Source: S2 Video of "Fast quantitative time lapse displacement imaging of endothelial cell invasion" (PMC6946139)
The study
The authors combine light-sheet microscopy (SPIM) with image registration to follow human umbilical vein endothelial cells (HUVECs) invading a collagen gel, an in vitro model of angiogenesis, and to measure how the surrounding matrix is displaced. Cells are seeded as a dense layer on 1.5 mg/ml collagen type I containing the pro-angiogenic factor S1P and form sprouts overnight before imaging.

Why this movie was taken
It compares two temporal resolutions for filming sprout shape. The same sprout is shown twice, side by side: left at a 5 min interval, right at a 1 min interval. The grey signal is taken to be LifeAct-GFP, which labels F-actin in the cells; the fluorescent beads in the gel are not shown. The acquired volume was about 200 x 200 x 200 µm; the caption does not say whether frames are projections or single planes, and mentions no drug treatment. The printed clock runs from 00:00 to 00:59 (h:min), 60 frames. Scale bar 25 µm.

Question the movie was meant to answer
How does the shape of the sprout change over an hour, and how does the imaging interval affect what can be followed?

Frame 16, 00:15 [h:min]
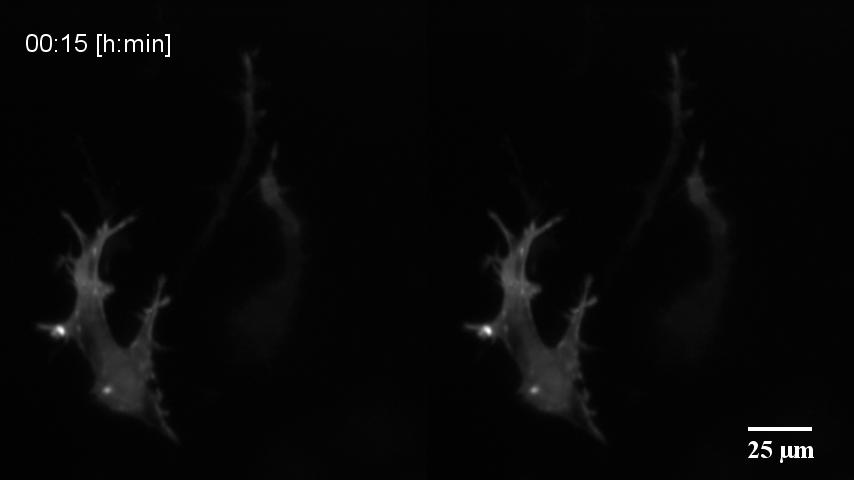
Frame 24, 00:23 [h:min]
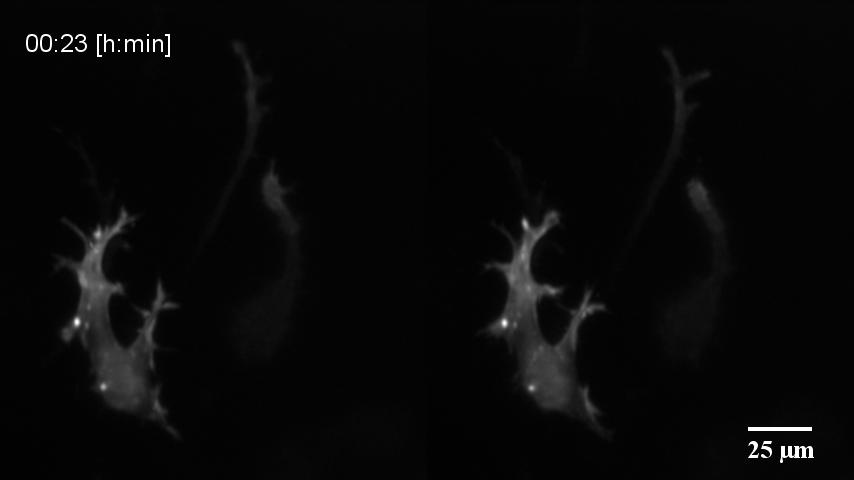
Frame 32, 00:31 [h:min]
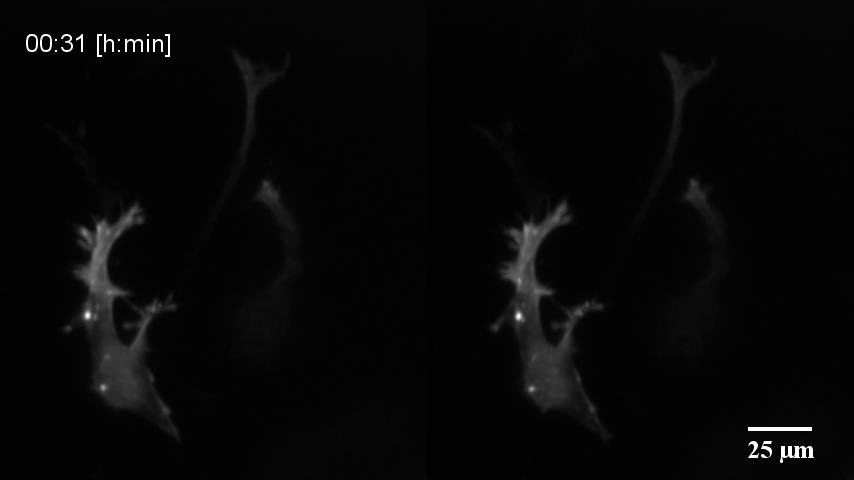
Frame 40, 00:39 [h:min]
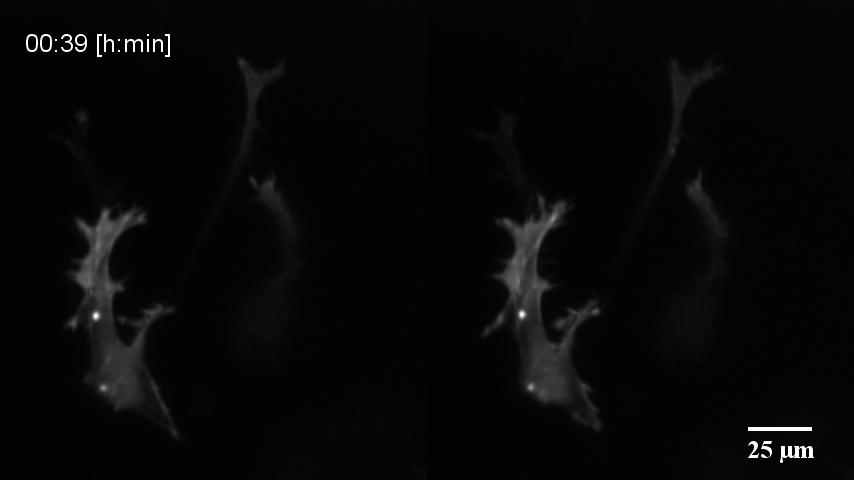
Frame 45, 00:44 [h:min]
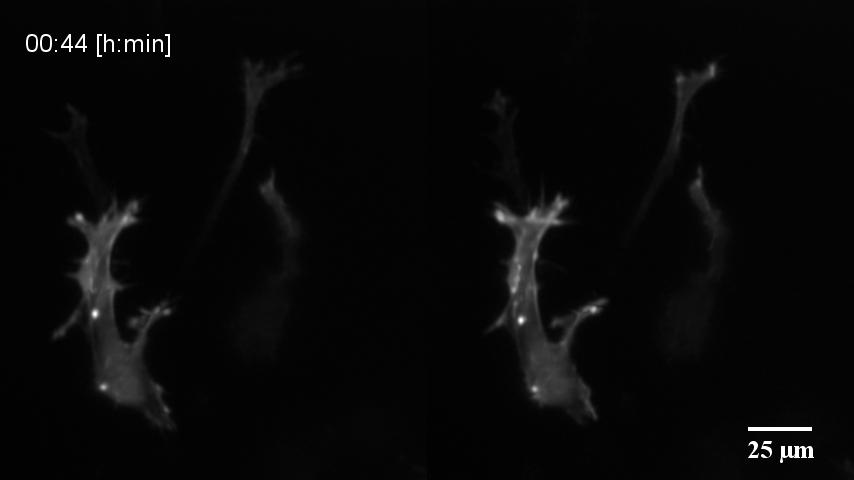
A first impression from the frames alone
A compact F-actin focus travels inward from a protrusion and then parks on the shaft. Frames: the focus is intense at 15 min after only moderate signal at 14 min. It moves inward in two bouts, about 14 µm in total by the notes, then stays within a few µm on the shaft. The stalk beside it later lengthens and shrinks independently. Knowledge: retrograde flow carries actin inward but normally disassembles it within minutes, so a dense mass lasting about 45 min is unusual. Inference: it could be collapsed membrane and actin, a macropinosome or vesicle coated with actin, an agent-induced clump, or a LifeAct aggregate. The move-then-park pattern suggests transport followed by docking.

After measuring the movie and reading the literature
Bright spot enters vessel sprout and stays
In one blood-vessel cell, one compact bright spot shows up in a side protrusion, moves inward about 14 µm and then stays for hours, but it first appears at a break in the recording when an actin-blocking drug was added, so whether it is a swallowed particle, a clump or something else is untested.

What cannot be tested here comes first: the bead channel, depth, a second label and a no-drug control are missing, and my bead-leakage test failed. So the cause and nature of the spot are untested. The count is one spot in one cell; 0 of 1 other sprout, seen in only a few frames, showed one.

The spot itself is real. Signal in a side protrusion of the thicker arm was 1.3-1.8 times the soma for 15 frames; at frame 16 a compact focus stands at 6.2 times. It moves inward in two quicker bouts, 1.7 and 1.3 µm/min, for a net 14.1 µm, then stays within 2-3 µm to the end. The neighbouring protrusion lengthens and shortens meanwhile. The whole-cell dimming at frame 16 is display scaling.

Two facts change its meaning. S1 Video is the same cell and recording, and there a mark for cytochalasin D is present from the 16-min frame; the S2 caption does not mention it. The focus therefore appears as the drug goes in. Also, the rest of the cell changes between frames 15 and 16 as much as it usually does in 3 min. A pause for drug addition would explain this; a sudden response to handling would too.

S1 shows the focus still present at 246 min, although its ratio to soma falls about 20 % in the last two hours. An ordinary actin patch should not last that long.

An engulfed particle or cluster is my slight favourite. Cells in this system engulf beads, the speeds fit actin flow, and fibroblasts carry captured particles inward, though they mostly leave latex beads alone. Against it, signal in the protrusion rises only briefly: by frame 20 it is back to its earlier level with the focus still there. Local condensation into a clump is thus nearly as likely. A drug cause is uncertain: dye took about an hour to arrive, yet the timing coincides and further clumps form later. A 19 % flux drop at the largest jump and a faint structure lost at the step keep a depth change or two objects possible.

The paper does not describe the spot in the text and figures I read. The bead channel and depth in the deposited raw stacks would decide. Its main use is as a warning that S2 spans a drug addition.

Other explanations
1. Clump of actin/membrane condensed in the protrusion, with or without the drug or handling as trigger (about 35 %). For: the drug mark is absent at 14 min and present at 16 min in S1, and the focus appears between 14 and 15 min; box flux is not lastingly raised; other clumps form later in the same cell. Against: dye arrival averages about 60 min (lowest about 35) and relaxation was expected at 75 min; only one such focus forms; protrusions stay active. No vehicle control.
2. LifeAct-GFP aggregate or autofluorescent organelle (about 12 %). For: another stable bright spot lies in the soma from frame 1. Against: sudden appearance at a protrusion, although the recording gap could hide arrival. No second label.
3. Ordinary dynamic actin patch or actin-coated macropinosome (about 5 %). Against: lasts for hours; that such coats last minutes is established knowledge, not tested here.
4. Two objects in projection, or a depth change at the step (about 8 %). For: a faint structure at upper left falls from 0.117 to 0.041 of soma across the step; 19 % flux drop at the largest jump. Against: frame shift at the step about 0.1 µm; a continuous track. Depth cannot be checked.

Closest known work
PMC10937934 (opened, passages) is the nearest: fibroblasts find microdiamonds with protrusions, take them up and carry them along actin; particles gather round the nucleus by 24 h. Same: capture at a protrusion, inward transport. Differs: known particles, fibroblasts, 2D; latex beads mostly not taken up, which counts against a latex-like bead here.
PMC2518865 (opened, passages): particles on HeLa filopodia move inward at 2.2 ± 0.8 µm/min with actin flow; cytochalasin D stops directed movement within about a minute. Same: direction and similar speed. Differs: 55 nm particles, 2D, seconds to minutes. The second bout here, 15-19 min after drug addition, would need the drug not yet to have reached the cell, or a different mechanism.
PMC6946139 (source, opened): states that cells engulf beads; follows none.
PMC5299216 and PMC6397297 (abstracts only): bead transport driven by actin polymerization; Lifeact side effects.
Actin aggregates under cytochalasin D: recalled knowledge; no open paper testing it was found.
Left as new: only this single 3D-sprout example of a focus kept for nearly 4 h.

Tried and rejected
Drift: rejected by the relative track and by frame shifts of at most about 0.2 µm. Display scaling as the cause of the focus: rejected, peak/soma rises about 3.5-fold. Lasting influx of signal: my earlier reading, now withdrawn, because box flux returns to 997 by frame 20. Left panel as a replicate: rejected, same data held for 5 min. Bead bleed-through in S8/S9: 4 beads, bead FWHM an implausible 9.4 µm, discarded. Early S1 soma ratios: not used, since the fixed soma box does not follow the cell. A pause at frame 15-16 is inferred: a burst of shape change caused by handling would give the same number.

